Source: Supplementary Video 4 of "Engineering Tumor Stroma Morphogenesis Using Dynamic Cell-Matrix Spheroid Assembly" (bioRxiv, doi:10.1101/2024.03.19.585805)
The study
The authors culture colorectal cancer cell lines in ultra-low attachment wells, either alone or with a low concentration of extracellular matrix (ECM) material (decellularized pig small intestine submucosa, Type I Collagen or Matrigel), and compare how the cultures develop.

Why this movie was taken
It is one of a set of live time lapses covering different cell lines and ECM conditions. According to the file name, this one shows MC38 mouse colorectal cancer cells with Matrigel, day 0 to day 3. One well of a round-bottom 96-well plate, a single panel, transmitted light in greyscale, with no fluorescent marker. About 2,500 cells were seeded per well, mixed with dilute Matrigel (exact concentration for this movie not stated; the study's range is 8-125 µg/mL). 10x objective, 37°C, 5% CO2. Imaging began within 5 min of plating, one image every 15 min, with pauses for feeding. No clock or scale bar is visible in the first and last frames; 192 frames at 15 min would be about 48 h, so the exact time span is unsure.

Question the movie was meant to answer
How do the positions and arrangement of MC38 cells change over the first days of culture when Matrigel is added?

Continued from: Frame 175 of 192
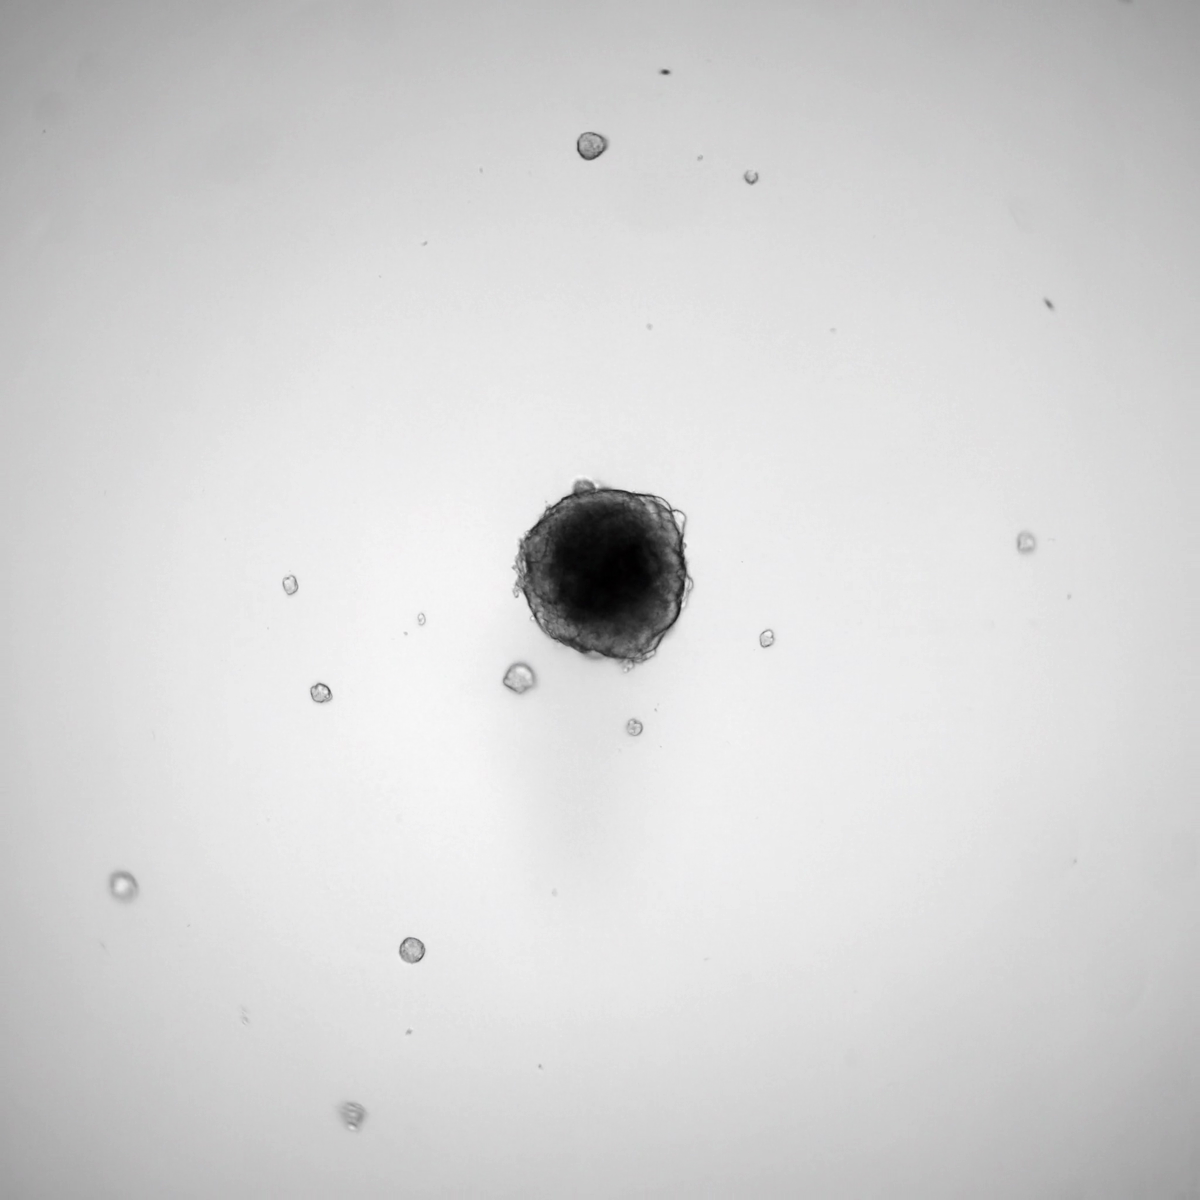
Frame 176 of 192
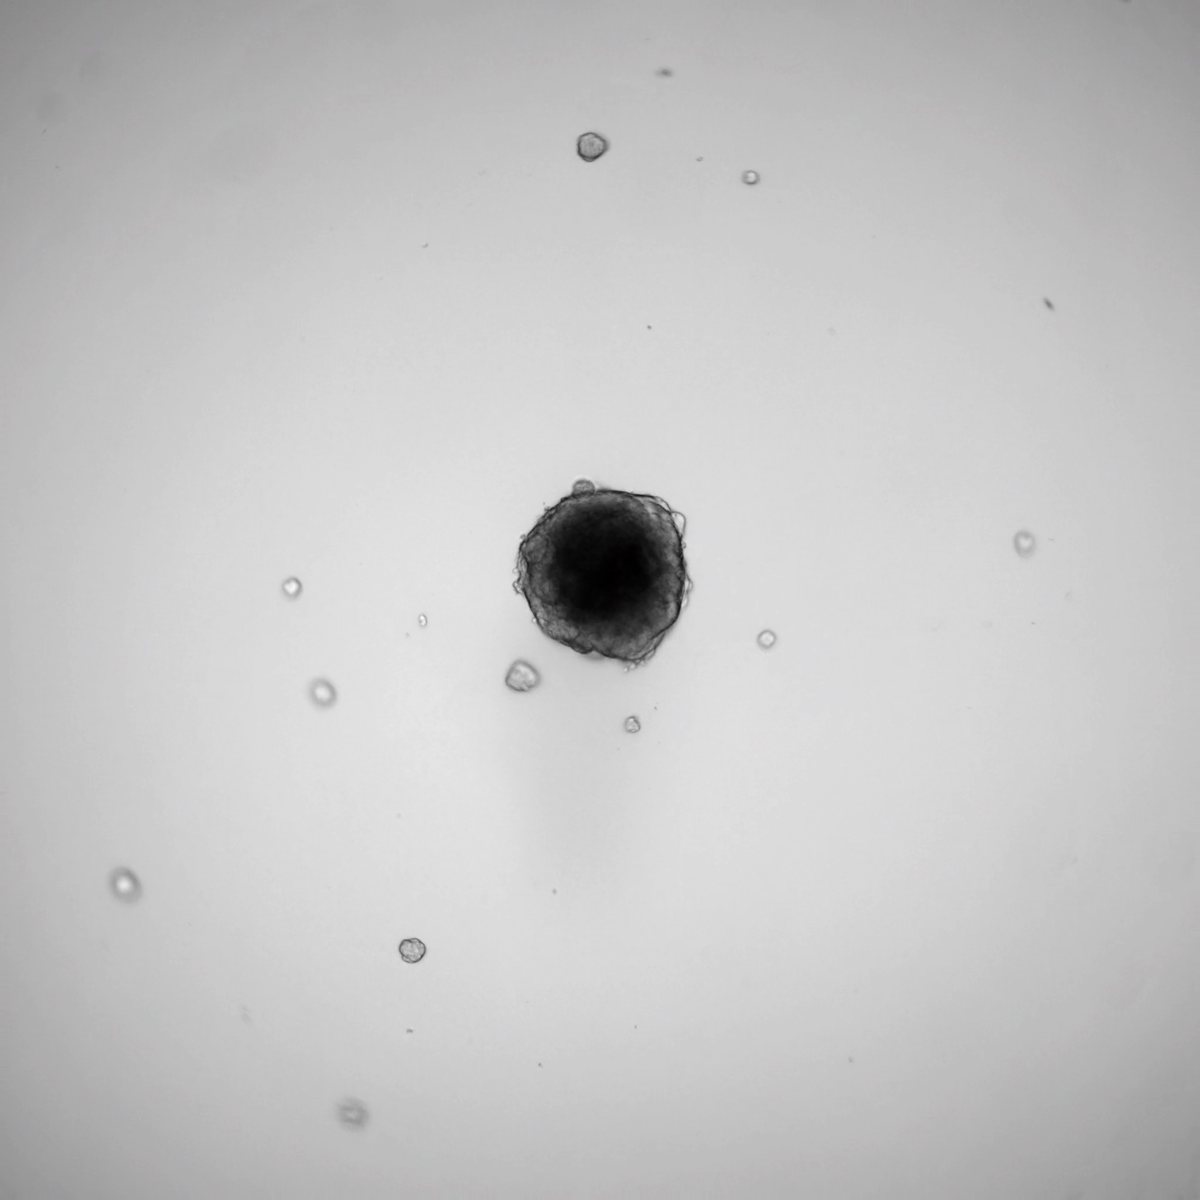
The MC38 spheroid keeps its size and overall shape over this short interval, and the captured satellite remains a separate ball at its surface. With its border now sharper, the satellite reads as a rounded knob with its own complete outline, partly overlapping the rim. Attachment seems secure, but its cells have not spread into the surface layer, so its own cohesion probably still outweighs the pull of the new contact. The small round bodies along one flank look fewer and sit closer to the edge, which could mean local tucking-in or a slight change of view.

Two groups lie below. The larger one, close to the lower flank, stays angular with flat sides, as expected if its cells are held together under uneven cortical tension. The smaller one farther out stays roughly rounded. Both edge slightly closer to the spheroid, continuing the passive convergence. Several outer groups become pale rings as focus and brightness change together, so their apparent rounding is not evidence of compaction.

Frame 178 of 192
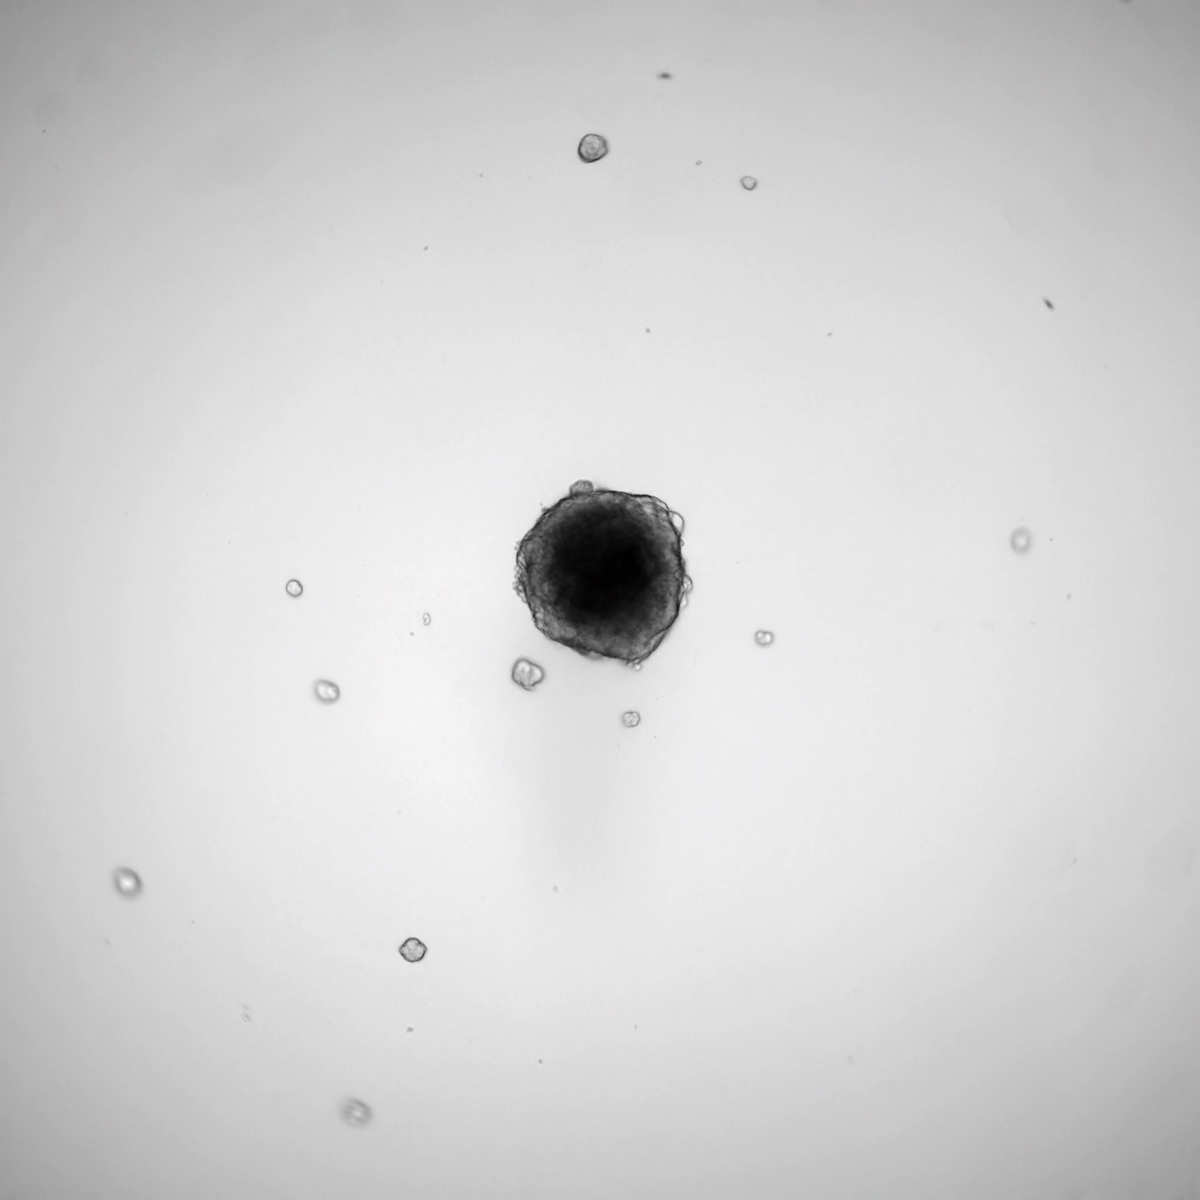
The MC38 spheroid holds its size over this half hour while its edge cells keep adjusting. The captured satellite still projects as a knob with a complete outline, and its contact with the rim shows no clear widening, so merging remains slow or stalled. On one flank, a few cells bulge out as clearer rounded outlines, perhaps rounding for division or held less tightly by their neighbours; no division is resolved.

The larger group by the lower flank changes from angular to lobed, with a cleft opening between its cells, so its shape is still reversible. It is big enough to hold a dozen or so cells, and most of these lie at its surface with few neighbours, so they probably shift easily, although turning would look similar. The smaller group below now appears lobed, but it passed through blur, so this may be existing cells coming into focus and not a division.

Groups on several sides move slightly closer without touching, continuing the slow passive convergence.

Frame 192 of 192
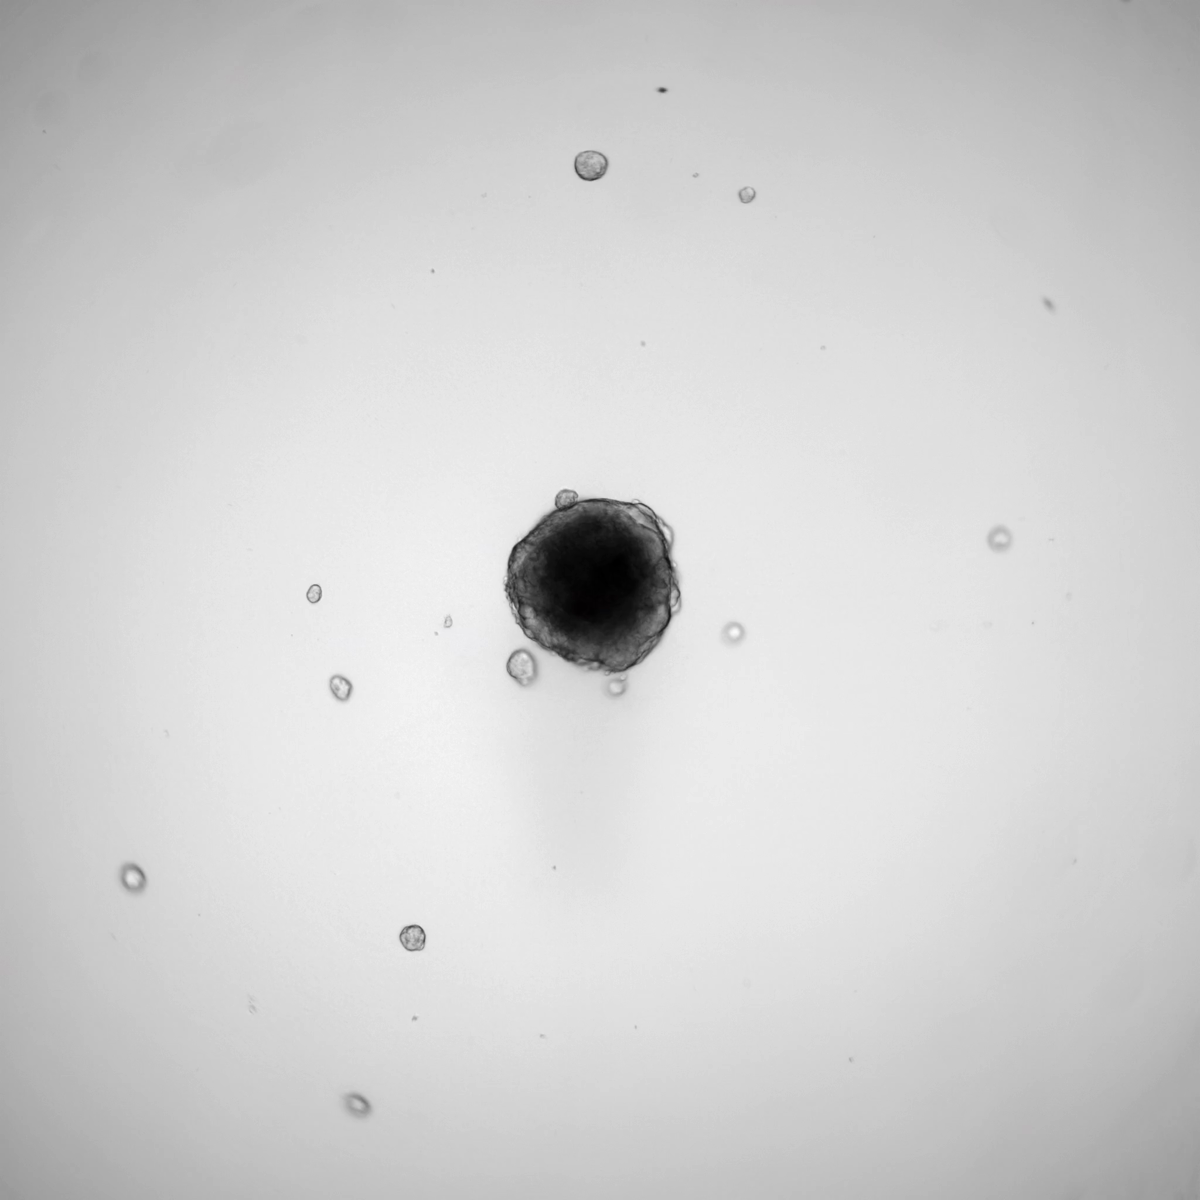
The MC38 spheroid holds its footprint over these last 3.5 hours while its surface tightens. The beads along one flank give way to a smoother edge and the opposite bulges flatten into shallower arcs, as expected when cortical tension and adhesion draw edge cells in. The dark core widens by only a few percent, so there is little sign of further thickening or packing; its darkness doesn't show core death.

The captured satellite now stands out as a rounder ball with a narrow base, more than five hours after contact. It stays attached, but its own cohesion probably still resists merging; slight rolling could also expose it.

The larger group by the lower flank loses its cleft within half an hour, then elongates. The smaller group approaches quickly, then slows near the rim with tiny bodies between, without clear fusion.

Overall, scattered cells have become one dominant spheroid with stragglers and no sustained outward migration. Matrigel's contribution needs a matrix-free comparison.

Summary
MC38 cells with nothing to grip below them gather by gravity, then probably hold together through cadherins, Matrigel-bound integrins or both, while actomyosin pulls the group inward. Times assume 15 min per frame; recording pauses may lengthen them. Scattered round cells collected at the well bottom within about 15 min and opened into a cohesive network by 45 min. The network contracted as one connected body, more than halving its footprint between 45 min and 1 h 45 min, and its holes closed by 3.5 h. It reached its smallest footprint by about 6.5 h, and by 9.5 h it was nearly circular and dense. From 9.5 to 13 h its surface smoothed at constant size, and by 21.5 h it had absorbed most of its loose round cells. From 13 h to 47.75 h its footprint grew by about 70%, almost all of it before 43 h. The few cells seen joining cannot explain this. A small group that touched nothing for many hours about doubled its area between 15.5 and 32.5 h and showed more cell outlines, so proliferation is likely, though no single division was resolved. Small groups kept converging; some merged, while others stayed separate. This order of aggregation, compaction and growth matches other spheroid-forming lines, where E-cadherin and actin drive the first two phases [PMC6361217].

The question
With Matrigel present, MC38 cells go from scattered individuals to one dominant, centrally placed spheroid with several satellites, and show no sustained outward migration. Frames 1, 4 and 8 show sedimentation, network formation and contraction; frames 15 and 39 show one continuous mass, then compaction; frames 53 to 192 show smoothing, enlargement and capture of satellites. The movie answers clearly how the cells' positions change. Alone it cannot say what Matrigel does, but the study's companion movies help. MC38 cells without matrix also settle within 15 min and end as one round spheroid, so neither step needs Matrigel. Assembly is slower there: the footprint falls by about a fifth over the hour in which it more than halves here, and a comparably round outline takes about 21 h instead of 6.5 h. The matrix-free spheroid ends smaller, grows by only about a quarter from 13 h, and has almost no satellites. With Type I Collagen, many separate clusters remain around a central spheroid, so any matrix does not act alike. Matrigel therefore probably speeds contraction and may favour growth, but each condition is one well, and starting cell number and satellite supply could differ.

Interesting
First, holes in the early network (frames 8–15) distorted into slits and opened at the edge rather than shrinking as rings. Weak links may yield under tension, letting cells exchange neighbours. I am moderately sure; test with faster imaging, blebbistatin, and cadherin or β1-integrin blocking.

Second, groups that arrived later merged more slowly. The first satellite lost its outline within about an hour of contact (frames 87–91). A later flank group stayed rounded for roughly eight hours (frames 127–161), and the satellite captured at about 42 h still stood as a ball at 47.75 h. Older, more cohesive groups may resist merging, perhaps because of a matrix coat. I am unsure, since rolling changes the view, the groups differ in size and there are few examples; test by fusing differently labelled spheroids of different ages and staining laminin.

Third, a paler rim surrounds a core that darkens strongly up to about frame 111; after that almost no light passes, so further change is hard to read. This could be thickness alone, denser packing, or an inner zone with less division or more death. The matrix-free spheroid also develops a dark core, so the cause need not be Matrigel. Confidence in any specific cause is low; test with EdU, hypoxia and cleaved-caspase staining in sections.

